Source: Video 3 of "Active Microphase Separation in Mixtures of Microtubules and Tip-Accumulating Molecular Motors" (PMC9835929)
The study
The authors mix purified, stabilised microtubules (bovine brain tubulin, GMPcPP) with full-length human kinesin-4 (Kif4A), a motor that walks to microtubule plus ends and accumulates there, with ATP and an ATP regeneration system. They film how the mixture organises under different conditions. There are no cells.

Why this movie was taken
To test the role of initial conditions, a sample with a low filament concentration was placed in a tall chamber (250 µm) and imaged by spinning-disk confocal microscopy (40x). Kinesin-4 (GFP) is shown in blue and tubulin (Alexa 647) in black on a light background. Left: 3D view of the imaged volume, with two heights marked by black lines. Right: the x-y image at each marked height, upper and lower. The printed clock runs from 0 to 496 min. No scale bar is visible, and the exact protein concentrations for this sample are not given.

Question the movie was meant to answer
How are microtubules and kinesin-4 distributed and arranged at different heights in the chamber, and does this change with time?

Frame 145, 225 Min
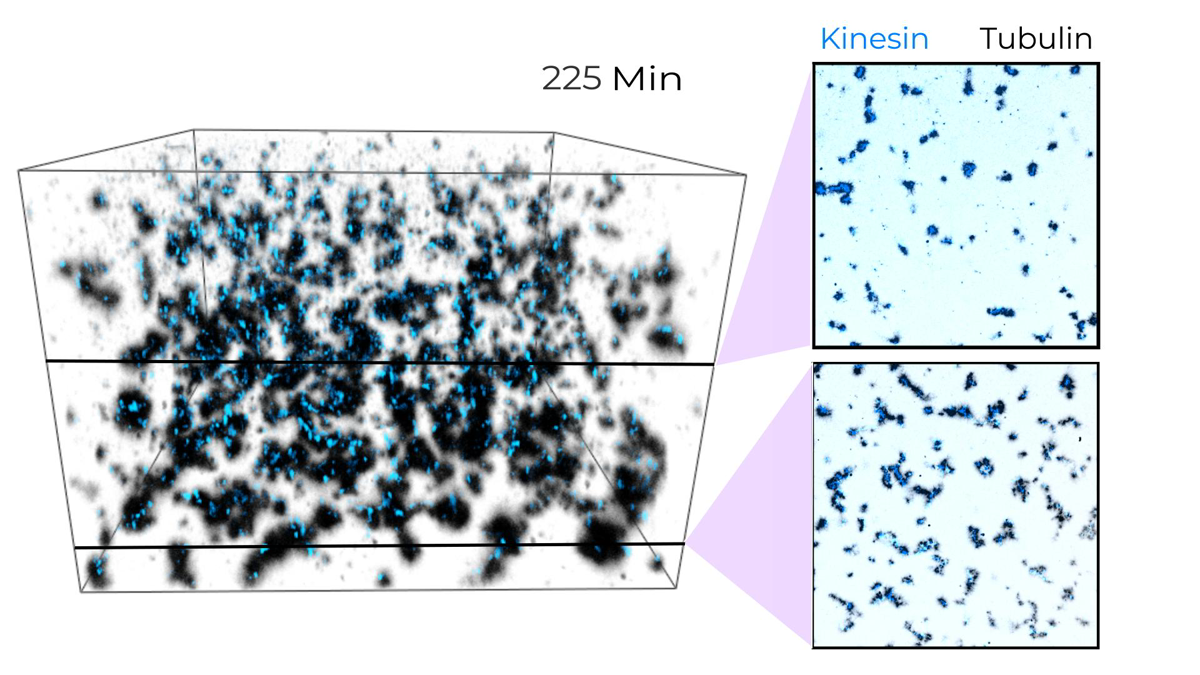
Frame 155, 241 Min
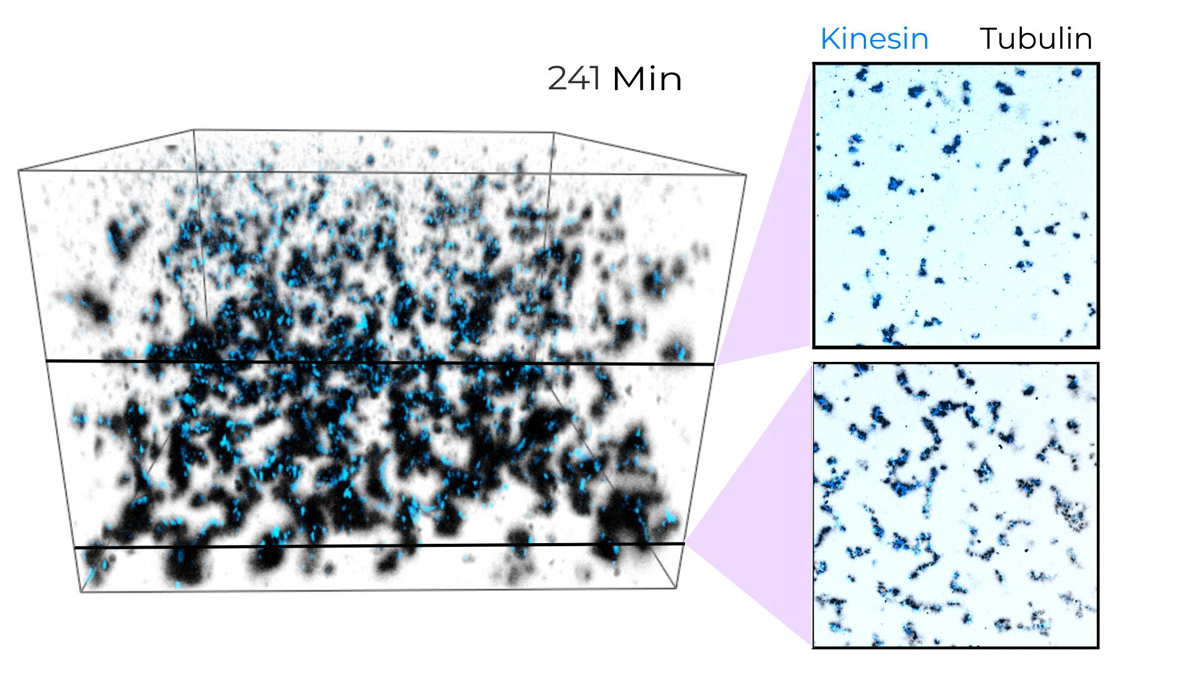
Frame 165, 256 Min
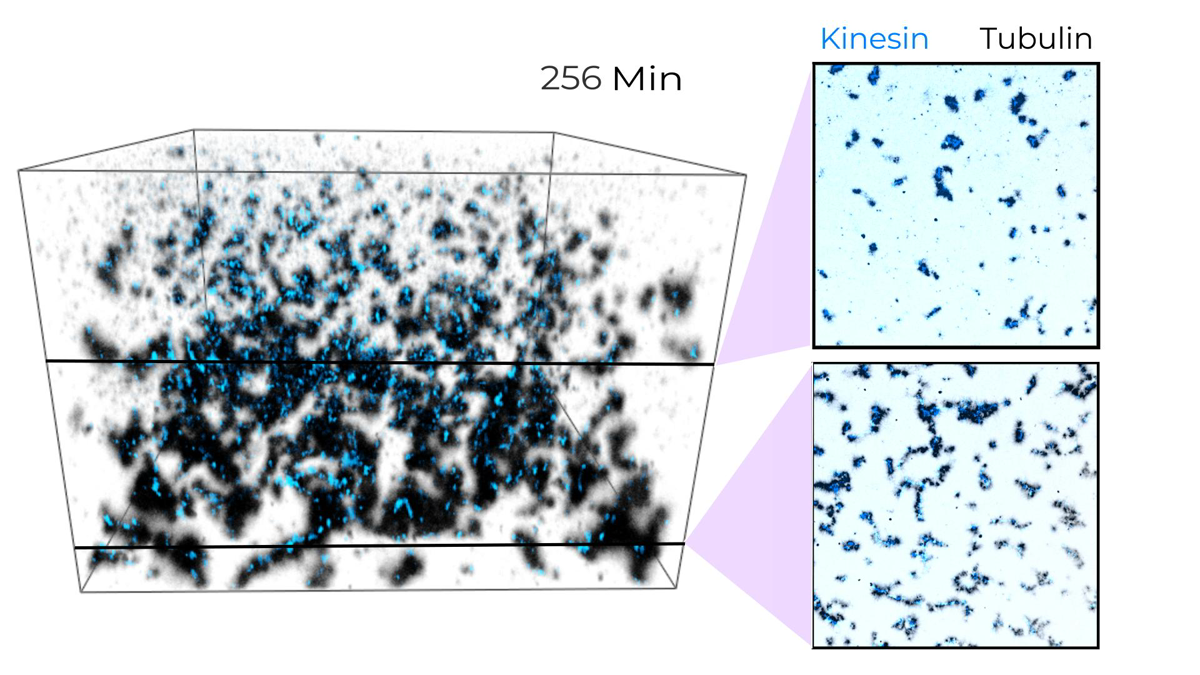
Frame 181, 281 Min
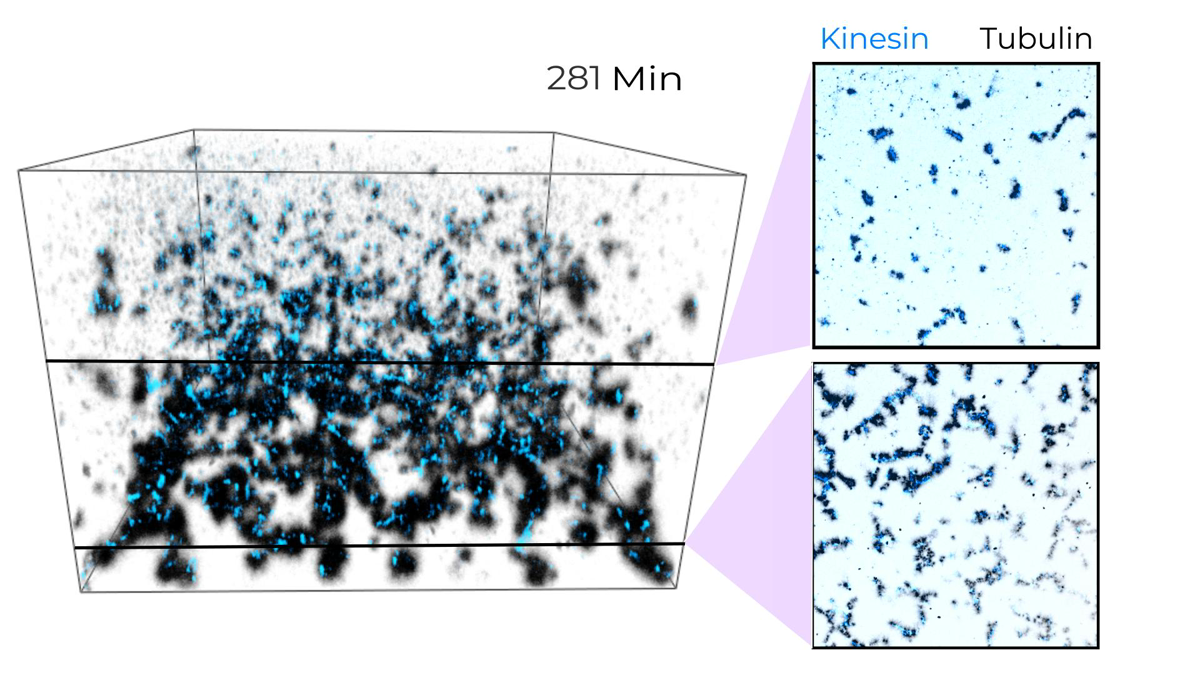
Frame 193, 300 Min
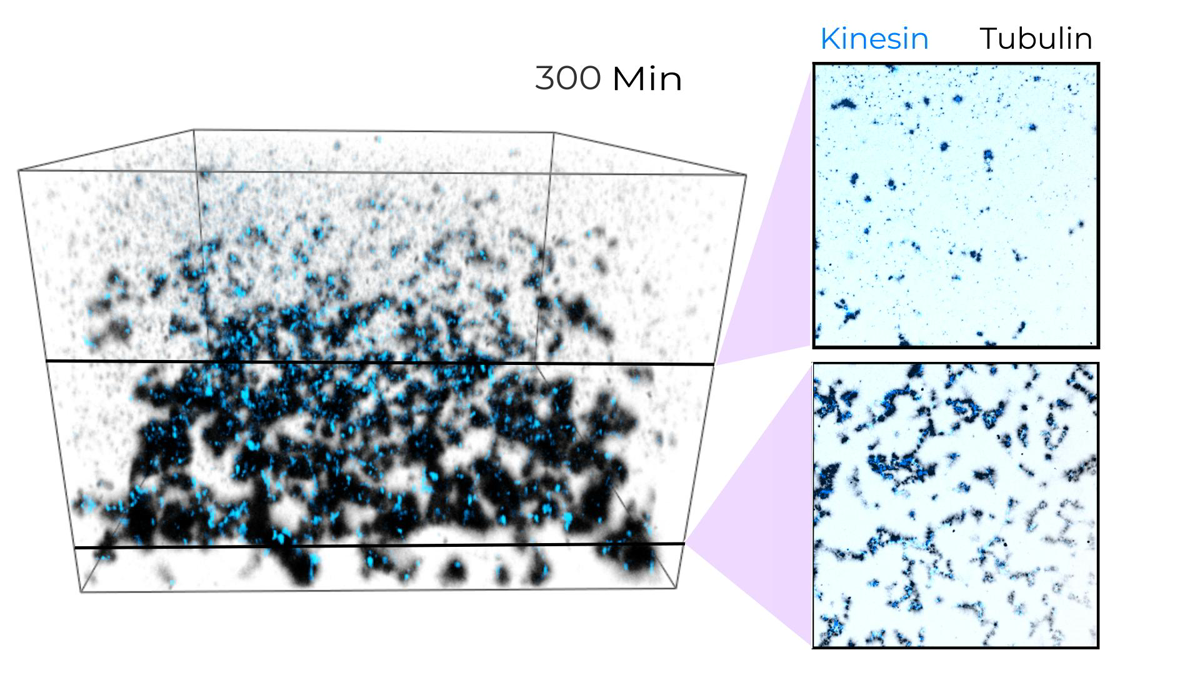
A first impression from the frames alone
A second generation of tiny assemblies multiplies while the large asters leave, without visibly growing. Seen: specks in the upper plane rise from tens at about 131 min to about 1,000 at 496 min, then level off. Each stays about as bright and carries both proteins. The early specks, by contrast, grew into asters within about an hour. Inference: removing the large asters may stop them sweeping up free filaments, so leftover material condenses but is too dilute or motor-poor to coarsen. Shed fragments or ageing aggregates are alternatives. The result is a two-sized population with few intermediates.

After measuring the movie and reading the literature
Late crop of tiny motor–filament specks that stay small
In the one tall chamber filmed, the first star-shaped clusters of microtubules and kinesin-4 grew and sank, and the fluid above then filled over about four hours with hundreds of micrometre-sized specks holding both proteins, which multiplied with little or no visible growth, for reasons that were not tested.

Kinesin-4 gathers microtubules into asters. In this chamber (one sample, one movie) they grow for about two hours, join and sink. The question is what happens in the fluid they leave.

What is untested comes first. No aged no-motor, no-ATP or unilluminated chamber was available, and the only comparable movie ends at 88 min, so the cause cannot be settled.

The observation itself holds. Small objects in the upper plane fall from about 200 to 43 by 131 min, then climb to 322 at 300 min and about 950 by 482-496 min, while aster-sized objects fall from 38 to none. Background is stable, the rise appears at every threshold, and opposite-sign spots number 0-2. Late specks keep a median area of 4 px; their signal is steady in one measure and rises 17% in another. That is little beside the first generation, but they lie near display resolution. The count slows rather than levels off, and part of its lateral gradient is uneven brightness.

Where do they come from? Texture in the 3D view rises across the depth, with half-rise at 251-288 min in six of seven bands and no climbing front. At 3-6 px from large asters, specks are below expectation in five of five frames from 271 to 334 min; later the deficit weakens, and one farther bin reverses. Gaps in the lower plane stay speck-poor. This favours large asters as sinks over shedding. Against it, speck tubulin rises about tenfold while visible background tubulin does not fall, although white clipping hides the dispersed pool.

Why do they stay small? The first reader's 'too dilute or motor-poor' fits poorly. The paper says much kinesin never joins asters, and its plot leaves about 100-220 of 300 nM tubulin in the upper fluid at 500 min. I infer that the leftover differs in kind: short filaments, inactive tubulin with motor, or ageing aggregates. Sweeping explains timing and depletion; ageing explains timing and arrest. I put them at about 40% and 35%.

The source figure shows the specks, but I found no mention in the text. The nearest paper opened describes sinking coacervate droplets replaced by new ones at the top; there they grow and sink again. What is left as new is a filament-motor case in which they do not. A chamber rotated to prevent settling, beside an aged no-motor one, would separate the leading accounts.

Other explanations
(1) Ageing aggregates of tubulin and kinesin, or light damage in the imaged field (about 35%; overlaps with the above). For: slow start after hours, near-constant size, all heights, no coarsening though motor is abundant, no visible source pool consumed. Against: only indirect; the lower layer still changes (image correlation 0.41 to 0.11 over 4 time points late, a check, though noise or stage jitter contributes), so ATP is probably not exhausted. Decisive controls are missing.
(2) Shed from the sedimented layer (about 8%). Against: no upward front, few specks in gaps of the layer. For: the 500 min x-z image is densest just above the layer, which settling or loss of image quality with height would also give.
(3) Shed by sinking asters (about 10%). Against: deficit beside asters. For: some bins at 350 min show a slight excess; debris could drift between 5-min time points; speck signal rises as large-aster signal leaves.
(4) Display rescale or unmasking of faint specks (about 5%). Against: stable background, all thresholds, specks also in the figure. For: slight brightening of specks could lift some over threshold.
(5) Specks raining from above as sole cause (about 2%). Against: top bands do not empty by 496 min.

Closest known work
PMC9835929 (source; opened): pictures the specks in Fig. 3(a,b), no discussion found.
PMC11865504 (opened at passages), nearest in logic: fuel-driven coacervate droplets sediment, fuse, shrink, and new droplets nucleate at the top, away from large ones. Same: sinking of large bodies is followed by new small ones above. Differs: liquid droplets, minutes-long cycles, new droplets grow and sink again, mechanism tested. Left as new: a filament-motor case, in one chamber, whose second population multiplies but does not coarsen.
PMC10014072 (opened at passages): mini asters before activation or many small asters depending on conditions; no late second population in the passages read.
PMC6037785 (abstract only): kinesin-14 clusters with soluble tubulin; a lead only.
PMC10367440 (abstract only): crosslinker condensates nucleating asters.

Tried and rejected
Display or threshold change as full cause: rejected. Illumination explains much of the apparent lateral gradient. Upward front from the layer: not found; an earlier object count by band was too noisy to order the bands. Excess beside asters: mostly deficit, with exceptions stated. Source mass balance: no visible pool falls, but clipping makes it inconclusive. Single-speck tracking or settling: impossible at about 5 min between images. Speck spacing more regular than random (1.12-1.30 of Poisson), but merging and resolution could cause this. Video 6 late texture looks like foam and filament ends, not free specks.

